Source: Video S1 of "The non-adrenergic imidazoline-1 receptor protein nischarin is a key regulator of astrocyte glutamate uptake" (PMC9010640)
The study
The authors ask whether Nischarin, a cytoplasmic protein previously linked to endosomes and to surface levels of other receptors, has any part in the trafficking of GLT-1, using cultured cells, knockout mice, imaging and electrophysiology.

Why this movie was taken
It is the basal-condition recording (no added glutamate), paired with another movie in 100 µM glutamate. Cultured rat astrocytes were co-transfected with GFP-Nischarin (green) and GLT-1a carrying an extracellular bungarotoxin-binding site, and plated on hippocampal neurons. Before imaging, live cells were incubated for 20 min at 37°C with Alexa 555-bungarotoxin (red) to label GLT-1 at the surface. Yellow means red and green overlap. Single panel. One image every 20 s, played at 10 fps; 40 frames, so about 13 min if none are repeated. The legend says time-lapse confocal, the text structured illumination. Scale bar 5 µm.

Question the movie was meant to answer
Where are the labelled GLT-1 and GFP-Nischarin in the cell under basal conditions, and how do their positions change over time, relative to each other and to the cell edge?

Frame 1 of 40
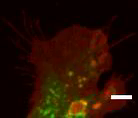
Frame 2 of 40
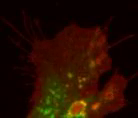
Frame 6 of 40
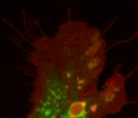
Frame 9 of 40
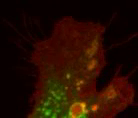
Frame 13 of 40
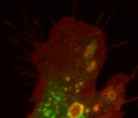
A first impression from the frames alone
Membrane repeatedly enters at one withdrawing flank, compacts into rings or spots, and in some structures Nischarin rises after GLT-1. In the frames, GLT-1-rich patches appear where the flank withdraws, move several micrometres inward and shrink. The upper patch goes from about 5 µm long to a small ring with a dark centre. Relative to GLT-1, Nischarin roughly doubles in the upper patch and also rises in the edge patch, while the brightest small punctum keeps a constant ratio, so general bleaching is a poor explanation. Inference: GLT-1 may leave the surface in bulk by a macropinocytosis-like route, with Nischarin recruited minutes later as the vesicle matures. The GLT-1-first, Nischarin-second order would make Nischarin a sorting factor rather than an uptake factor. Against this, the later streak shows no such rise, and structures moving inward also reach thicker cytoplasm with more soluble Nischarin.

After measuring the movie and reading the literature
Inward-moving transporter patch gains Nischarin later
In one resting astrocyte, one 5-µm patch rich in a glutamate transporter moved inward from a retracting side and shrank to about half its length, while the protein Nischarin, faint on it at first, rose about threefold during the first two and a half minutes of filming.

The claim that membrane closes off into a macropinosome needs fluid dextran, surface stripping and a z-stack. The claim that Nischarin follows PI3P needs a PI3P marker or a PX mutant. None exists here, and whether withdrawal causes the event was not tested against quiet edges. What follows is order and movement, in one cell edge.

Frame 20 is a copy of frame 1, and the last frame of the glutamate movie a copy of its first. Both were excluded.

One of five structures shows the full event. As the right flank withdraws by one to two and a half micrometres, the upper patch, rich in GLT-1 and about 5 µm long, moves nearly 6 µm inward and contracts to about 2.6 µm. A dark centre is visible by eye but clear in only one radial profile. Between frames 3 and 8, about 100 s, mean Nischarin excess rises roughly threefold and mean GLT-1 excess by a quarter. Integrated GLT-1 rises 1.7-fold against 4.4-fold for Nischarin, so GLT-1 is not strictly constant. Reference puncta drift slightly down, and the same pixels without the patch lack the signal. Ordinary cytoplasm at those depths differs by only a few units.

Repetition is weaker than claimed. A ring in the neighbouring lobe also gains Nischarin, then loses it by frame 16. The edge patch gains it while docking on a spot already positive, and two later streaks have no GLT-1-first phase. Under glutamate two of four tracked puncta start red and gain Nischarin; one is flat and one falls. That movie may show the same cell.

The best reading, slightly under even odds, is macropinosome-like uptake followed by endosomal maturation. PI3P appears on macropinosomes minutes after formation, and Nischarin's phox domain binds PI3P. Docking with existing Nischarin endosomes and a fold still open to the outside remain live rivals.

The inference that Nischarin sorts rather than takes up GLT-1 is unsupported. It is faintly present from the start, the delay is unknown because GLT-1 had already gathered when filming began, SNX5, another PX protein, reaches ruffles before macropinosomes form, and the feeding assay links Nischarin to more internalised GLT-1.

The source paper is the nearest known work. It says GLT-1 enters Nischarin vesicles pinched from the membrane, and Figure 3C displays one red object acquiring a green rim under glutamate. What is left is one basal, micrometre-scale event at a withdrawing flank, with its ratio measured: a modest new case of a known kind.

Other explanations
1. Fusion or docking with pre-existing Nischarin endosomes: about 0.25. For: the edge patch visibly docks on a positive spot. Against: in the upper patch green appears along the whole patch in three frames with no incoming punctum seen; small vesicles would be missed at this resolution. Untested.
2. A fold, dorsal ruffle or infolding still open to the outside, with Nischarin accumulating at it: about 0.2. For: no scission evidence; the first images look like folded membrane. Against: the patch rounds up and persists for more than 10 min. Soluble protein alone should rise with its surroundings, and local cytoplasm rises far less. Untested without stripping or z-stack.
3. Thicker cytoplasm or focus drift: about 0.05. Against: puncta P1 and P2 nearly flat, small cytoplasm gradient. Cannot be wholly excluded in one plane.
4. Codec, chroma or splice artefact: about 0.05. For: 138 x 118 px compressed video, coarse frames 1-2, spliced frame 20. Against: the rise is also in luma excess, 6 to 25 over frames 3-8, and does not use frames 1, 2 or 20.

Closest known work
Nearest: PMC9010640 (opened, source). Same proteins, probe and displayed order (Figure 3C), about 1 µm object, glutamate. Left as new: in one basal-condition cell edge, a 5-µm patch by a withdrawing flank compacts and its Nischarin/GLT-1 ratio is measured over time.
PMC4179697 (opened, passages): PI3P accumulates on macropinosomes a few minutes after formation; macropinosomes form as ruffles recede after Rac1 is switched off. Same kind of order; no GLT-1, Nischarin or astrocytes.
PMC2576169 (opened, passages): SNX5, a PX protein, is on new macropinosomes and also on ruffles before formation, so a PX protein can act at uptake.
PMC2966440 (opened, passages): PX-BAR sorting nexins in macropinocytosis; proposes PX-PI3P recruitment shortly after formation.
PMC2726762 (opened, abstract passage only): Rab21 reaches macropinosomes about a minute after Rab5.
PMC4915597 (not opened, abstract only): live GLT-1 clusters and diffusion in astrocytes.
Searches joining glutamate transporters or Nischarin with macropinocytosis gave no match; titles and abstracts of the open collection only.

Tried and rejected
Frame 20 as a real change: splice copy of frame 1. Bleaching or scaling. Cytoplasmic position: depth profile and same-pixel shadows. Edge patch as an independent case: confounded by docking. Pooled mmc3 puncta: only a loose rise, so tracked singly, and 2 of 4 did not rise. Automatic threshold on punctum P returned nothing; replaced by a fixed disc. Radial profile for a ring: convincing only in frame 33, since the minimum search drifted to the rim. Not run: a comparison of withdrawing with non-withdrawing edges (call budget nearly spent).

